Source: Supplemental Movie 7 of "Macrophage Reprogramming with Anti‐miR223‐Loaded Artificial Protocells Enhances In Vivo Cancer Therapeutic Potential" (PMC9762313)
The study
The authors inject artificial protocells, cell-like capsules about 2 µm wide with a cross-linked protein-polymer membrane, into zebrafish and test whether they can deliver cargo to innate immune cells.

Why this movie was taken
It is part of the basic description of protocells after injection into the bloodstream, before any therapeutic cargo is tested. It is a time-lapse confocal movie of the caudal hematopoietic tissue (CHT), a vessel network in the tail, in a living, anaesthetised Tg(mpeg1:mCherry) larva injected at 2 days post-fertilization and imaged about 12 h later. Green: FITC-labelled protocells. Red: mCherry in macrophages. Yellow: overlap of green and red in the image. The grey background appears to be transmitted light. Single panel; the printed clock runs from 0 to 20 min over 25 frames (about 50 s apart if evenly spaced). No scale bar is visible in the frames seen. The match rests on the file's caption and the colours; Movie S5 (same line, 0.5 h after injection) looks similar and is not fully excluded.

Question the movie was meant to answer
Where are the protocells in this region, how do they behave over time, and how are they positioned relative to the macrophages?

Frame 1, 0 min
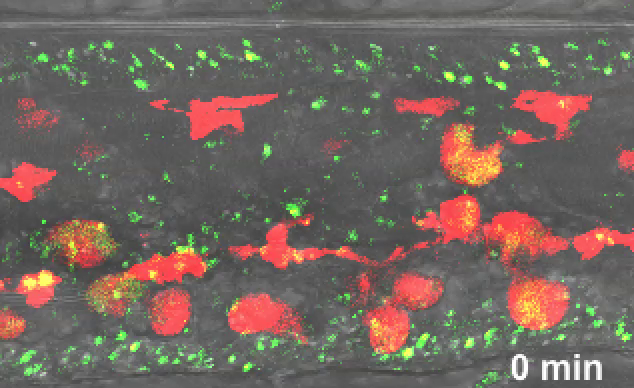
The caudal hematopoietic tissue is a blood-forming niche in the tail, where a venous plexus lies between the caudal artery and the caudal vein. Slow flow there brings blood-borne particles close to vessel walls and resident macrophages. In zebrafish, macrophages and scavenger endothelial cells dominate nanoparticle clearance in the caudal vein (PMC9665412); protocells about 2 µm wide are far larger, and could be engulfed, stick to endothelium or keep circulating. The movie asks which of these fates is visible about 12 h after injection.

At this point FITC puncta, probably protocells singly or in clusters, fill two bands along opposite margins of the tissue, where the caudal artery and caudal vein probably run, with fewer scattered between. Somewhat more than half of the FITC-positive area lies outside mCherry-labelled cells, so macrophages have not captured all the label. No endothelial marker confirms the vessels.

Macrophages take two broad forms: flattened or branched cells with processes, and large rounded cells, including one cup-shaped cell. Several rounded cells contain spread-out, speckled FITC rather than discrete 2 µm bodies, whereas one small macrophage holds two compact bright bodies. Other macrophages with equally bright mCherry show almost no FITC, which argues against bleed-through and favours uptake before filming, though autofluorescence or overlap in depth could contribute. One frame cannot separate adherent from flowing protocells.

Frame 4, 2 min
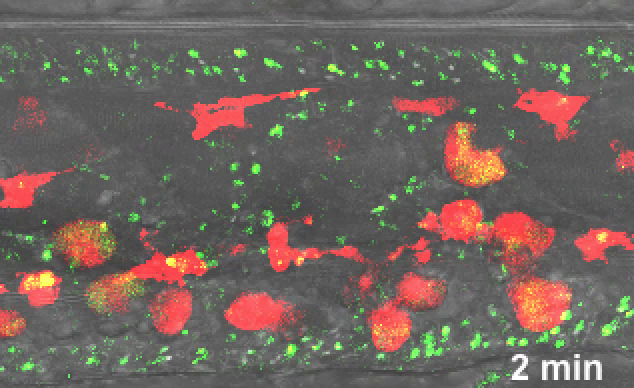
Most protocells in the two bands are probably still circulating: from scan to scan their spots form new arrangements while neighbouring macrophages hold position, so tissue drift cannot explain the change. The bands therefore mark flowing lumens, probably the caudal artery and vein, and their double-positive spots also fail to stay put, which argues against fixed autofluorescent tissue. Brief streaks between the bands and across one rounded macrophage fit particles moving during the scan. A few small FITC spots in the middle do persist, so a minority may be adherent or held by endothelium. One of these lies under the edge of the branched macrophage at 0 to 1 min and is left bare, in the same place, when that edge draws back by 2 min.

Macrophages move on a slower scale. The flattened cell beside one band lengthens a thin process along it, with FITC overlap near its tip by 2 min; contact or capture is possible, but so is overlap in depth. Another macrophage, at the field edge, extends a process and holds a compact FITC spot, while rounded cells keep their place and speckled FITC, consistent with earlier uptake. No engulfment is clearly visible.

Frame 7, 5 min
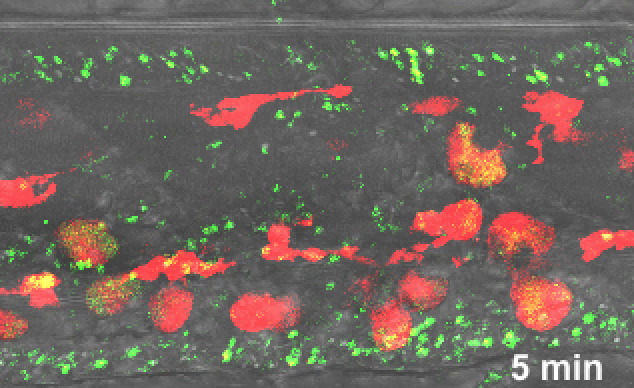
The spread macrophages are patrolling actively while the protocell stream keeps renewing itself. The flattened macrophage is migrating along the neighbouring band: its tip has advanced by more than one rounded-macrophage diameter since the start and now broadens while its rear process shortens and its body narrows, as in actin-driven crawling. The bright FITC spot near its tip is gone by 3 min, so it was probably a passing protocell; a faint fleck on the process stays nearly where it was as the cell moves on. Another macrophage sends a thin branch inward, mostly between 4 and 5 min, and a rounded one elongates, so the two shapes are not fixed classes. The field-edge macrophage curls two arms into a cup around a space without FITC, perhaps for fluid uptake or to engulf something unlabelled.

The branched macrophage slides over the fixed FITC spot at its edge, which is bare at 3 min and covered at 4 and 5 min. The spot does not move with the cell, so this is overlap or contact with retained material, not capture. A compact overlap in the cell's other lobe has been there since the start and shifts with that lobe by 5 min, as stored label would. Bright spots on two rounded macrophages come and go, so those are probably passing protocells, whereas their diffuse FITC persists.

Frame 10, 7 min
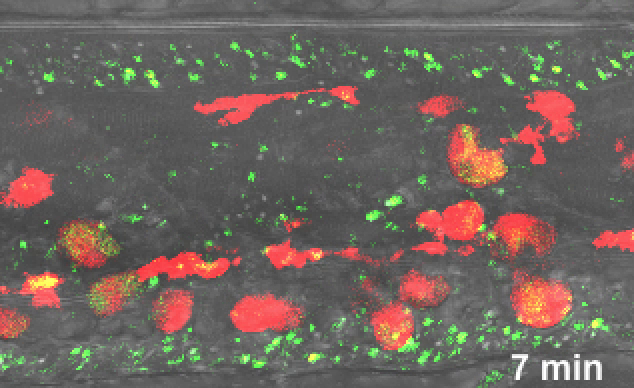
The macrophages are remodelling their processes quickly while the rounded, FITC-laden cells stay put, yet some of the moving cells carry label too. The macrophage at the field edge withdraws its long process, closes its cup around a space without FITC and gathers into a compact body by 6 min, probably through actomyosin contraction, and its small FITC spot stays inside it throughout. The branched macrophage pulls in most of its upright arm between 6 and 7 min and consolidates along its horizontal axis. The overlap in its forward lobe travels with that lobe and is compact at 7 min, which strengthens the case for internalised label but does not prove it. Near the cup-shaped cell, another macrophage broadens its descending process, then branches it sideways.

The flattened macrophage has stopped advancing. FITC reappears at its tip at 7 min, but earlier overlap there did not last.

Between the bands, larger bright FITC spots appear at 6 min and occupy different positions at 7 min, probably protocells or clusters passing through a slower plexus channel. The small fixed spots nearby remain, so retention and flow coexist. Bright overlap on an elongated macrophage at 6 min is mostly gone by 7 min, arguing against stable capture.

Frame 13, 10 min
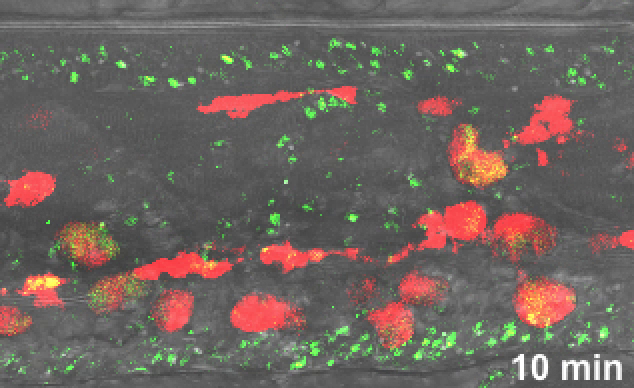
The plexus between the two main streams appears to carry protocells in pulses, with little new capture. At 8 min a file of FITC puncta runs beside the elongated macrophage, with bright overlaps on that cell, as at 6 min; by 9 min most have gone, so this was probably a brief flow through a narrow channel. The rounded macrophage at the lower stream likewise loses its bright spots after 8 min, leaving diffuse speckle, which favours passage over or under it.

The branched macrophage keeps compact FITC overlap in its forward lobe through 10 min despite continued reshaping, again consistent with internalised label. Its upright arm is a thread at 8 min, thickens to a stub at 9 and is absent at 10.

Near the cup-shaped cell, a macrophage retracts its side branches and gathers into a more compact shape, while another consolidates its lobes and extends a process toward the branched cell. At the far side of the field, a macrophage that carried a compact FITC spot is moving out of view. The flattened macrophage barely advances; puncta line its front at 10 min, but lie outside it, so contact is unproven.

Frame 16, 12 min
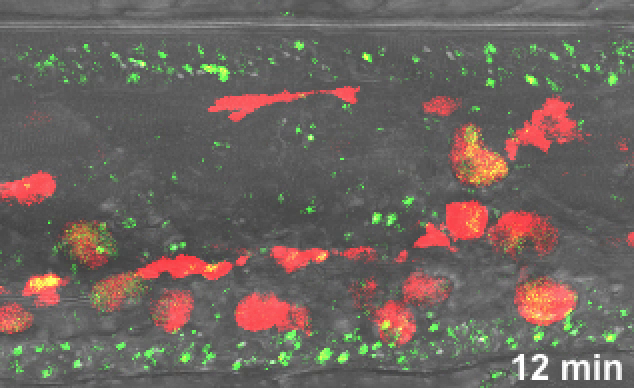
The plexus still carries protocells transiently while macrophages reshape around it, with no secure capture. Shortly after the previous frame, FITC puncta form a curved file from the flattened macrophage's front into the middle of the tissue, and a short streak appears beside the cup-shaped cell; the streak is gone and the file has broken up by 11 min. The puncta lining that front were therefore probably passing through a curved channel. A few faint midfield spots stay fixed, again suggesting retention.

The macrophage that reached toward the branched cell withdraws its process by 11 min into a wedge-shaped lobe, leaving mCherry islands that could be fragments or thin parts out of focus. The branched cell draws its rear off the fixed FITC spot, which stays behind, yet keeps the compact overlap in its forward lobe. That contrast separates retained material in the tissue from label the cell probably holds. Near the cup-shaped cell, a macrophage extends a process until its tip abuts that cell, so contact between macrophages is possible, while the field-edge macrophage re-extends. The flattened cell mainly draws in its rear.

New bright spots on the rounded macrophage by the lower stream could be capture or overlap; similar ones vanished before.

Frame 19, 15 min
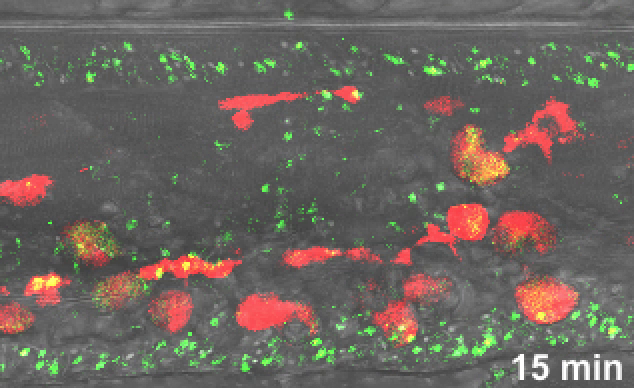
The macrophages keep probing their surroundings while plexus flow brings another brief wave of protocells. The wedge-shaped macrophage stretches a thin strand toward a neighbouring mCherry island at 13 and 14 min, then branches. That island was therefore probably a thinly connected part of the cell rather than a fragment. Near the lower stream, another macrophage curls its tail around an unlabelled round, cell-sized body by 14 to 15 min. A blood stem or progenitor cell is a reasonable guess, because macrophages in this niche engage those far more often than red cells (PMC9524573); engulfment is not shown. The flattened macrophage rounds up a side process at its rear, and its neck thins as FITC appears at the neck and front at 15 min.

Bright FITC spots also appear along the elongated macrophage only at 15 min, resembling the passing file at 8 min, so capture is unproven. Spots on the lower-stream rounded macrophage shift position, leaving passage or internal movement possible. The branched cell's compact overlap breaks into dimmer grains, perhaps redistributed cargo or a focal change. On one speckled rounded cell, a FITC spot appears at 13 min and holds its place through 15 min, a candidate for label gathered or newly taken up. The small macrophage beside these cells keeps two compact bodies throughout, and the field-edge macrophage's FITC spot brightens at 15 min.

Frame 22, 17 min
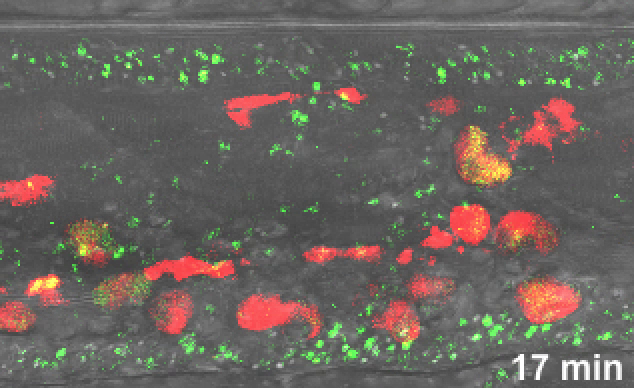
The macrophages are shortening and gathering in their processes, while most new protocell contacts again prove brief. The wedge-shaped macrophage loses its strand to the neighbouring island. Its descending branch swells into a lobe that shrinks to a speck by 17 min as the wedge thickens, probably through actomyosin contraction, although tilting out of the focal plane could look similar. The branched macrophage draws in its rear and fills its front lobe, so it shifts slightly toward that island. FITC grains remain in both lobes, which fits carried, redistributed cargo.

The bright spots along the elongated macrophage fade by 17 min, supporting passage rather than capture. FITC at the flattened cell's front vanishes and then returns, as if the channel beside it is repeatedly resupplied. The small macrophage still holds its bright overlap, and the field-edge macrophage's spot stays inside it and bright. On one speckled rounded cell, the FITC spot seen at 13 to 15 min is still present at the same place and brighter at 17 min, which favours label held by the cell over a passing protocell, though a spot fixed beside it remains possible. The curled tail still has not closed around the unlabelled body, even with a short second process on the body's other flank.

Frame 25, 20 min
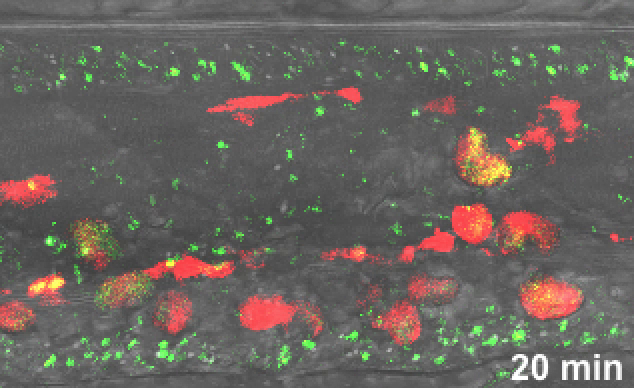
The streams still carry mostly free protocells about 12 h after injection, while macrophages keep probing without a clear new capture. FITC puncta gather along the elongated macrophage at 19 min but largely clear by 20 min, another of its repeated waves and again best read as passage. Bright spots on the lower-stream rounded cell at 17 min and on the rounded cell beside the wedge at 19 min are also lost. Other label stays: the small macrophage keeps its bright overlap, the field-edge macrophage keeps a compact spot now about twice as bright as at the start, and one speckled rounded cell still shows its spot. These are most consistent with label held inside macrophages, though a change of focus could explain the brightening.

The wedge-shaped macrophage stretches back toward the neighbouring island, supporting a shared cell. The rounded cell beside it shows a lower flap that grows until 19 min and then disappears, perhaps a short-lived protrusion or an overlapping process. The branched macrophage's rear lobe fades as a faint trail extends toward the island, through retraction, loss of focus or the general mCherry fading; its front lobe keeps FITC. The curled tail still embraces the unlabelled body without closing. The flattened macrophage extends its rear while its side process thins, so its crawling is not persistently directional.

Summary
The caudal hematopoietic tissue brings blood-borne particles close to resident macrophages. Throughout the 20 min, FITC-labelled protocells rearranged between scans in two marginal streams, probably the caudal artery and vein, so much of the label remained in circulation. Between the streams, puncta arrived in brief waves, notably along the elongated macrophage at 3, 6, 8, 15 and 19 min and in a curved file soon after 10 min, while a few faint spots stayed fixed.

Macrophages changed more slowly. The flattened cell crawled along one stream mainly before 5 min, then mostly reshaped. The branched cell slid over and off a fixed FITC spot without taking it, lost its upright arm by 10 min, and carried a compact overlap that broke into grains by 15 min. The wedge-shaped cell repeatedly extended and withdrew processes, and another macrophage curled around an unlabelled body from 14 min without closing. Rounded cells largely kept their places and diffuse FITC, consistent with uptake before filming. Most bright new contacts disappeared, and no complete engulfment of a protocell was visible.

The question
The movie answers partly. Location and behaviour are fairly clear: roughly half to two thirds or more of the FITC-positive area lies outside macrophages, mainly in two streams whose patterns differ at 0, 5, 10, 15 and 20 min, with fewer puncta in the intervening plexus. The rest overlaps macrophages, a large retained share. Intervals of about 50 s show renewal, but not speed or direction.

Their relation to macrophages is less certain. Many pass beside or across these cells, as at 15 min, while persistent overlap in the cup-shaped, speckled rounded, small and field-edge macrophages from 0 through 20 min suggests internalised label. Without depth views or a vessel marker, internalisation, adhesion and overlap cannot be separated. mCherry fades during filming, so thinning or vanishing processes need caution.

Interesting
1. Carrying label does not stop a macrophage moving: the field-edge and branched cells remodel while holding compact FITC, and some rounded cells hold almost none. Diffuse FITC is nevertheless concentrated in rounded cells. Cargo loading might round cells up, or rounded cells might occupy better capture sites. The association is weak to moderate; its cause is unknown. Tracking individual macrophages from injection, with control particles, would test the order.

2. Rounded macrophages hold diffuse FITC, without the discrete 2 µm bodies seen in the small macrophage and in the paper's movie at 0.5 h. Breakdown in phagolysosomes could spread the label, but the speckle itself is mostly image noise and gives no particle size. Macrophages with bright mCherry and no FITC argue against bleed-through. Confidence is low to moderate, because focus and autofluorescence remain, and acid dims FITC. A pH-insensitive label, a lysosomal marker, unlabelled controls and z-stacks would help.

3. Protocells pass in waves through the plexus while a few spots stay fixed. Intermittent channel flow could control macrophage exposure, and endothelium might retain the fixed spots. Transience is clear, but sparse sampling could create apparent pulses, and endothelial retention is a guess; stabilin-2-dependent scavenging in the caudal vein is shown for nanoparticles (PMC9665412), not for particles this large. Fast imaging in a line with labelled endothelium, with stabilin receptors disrupted, would test both.

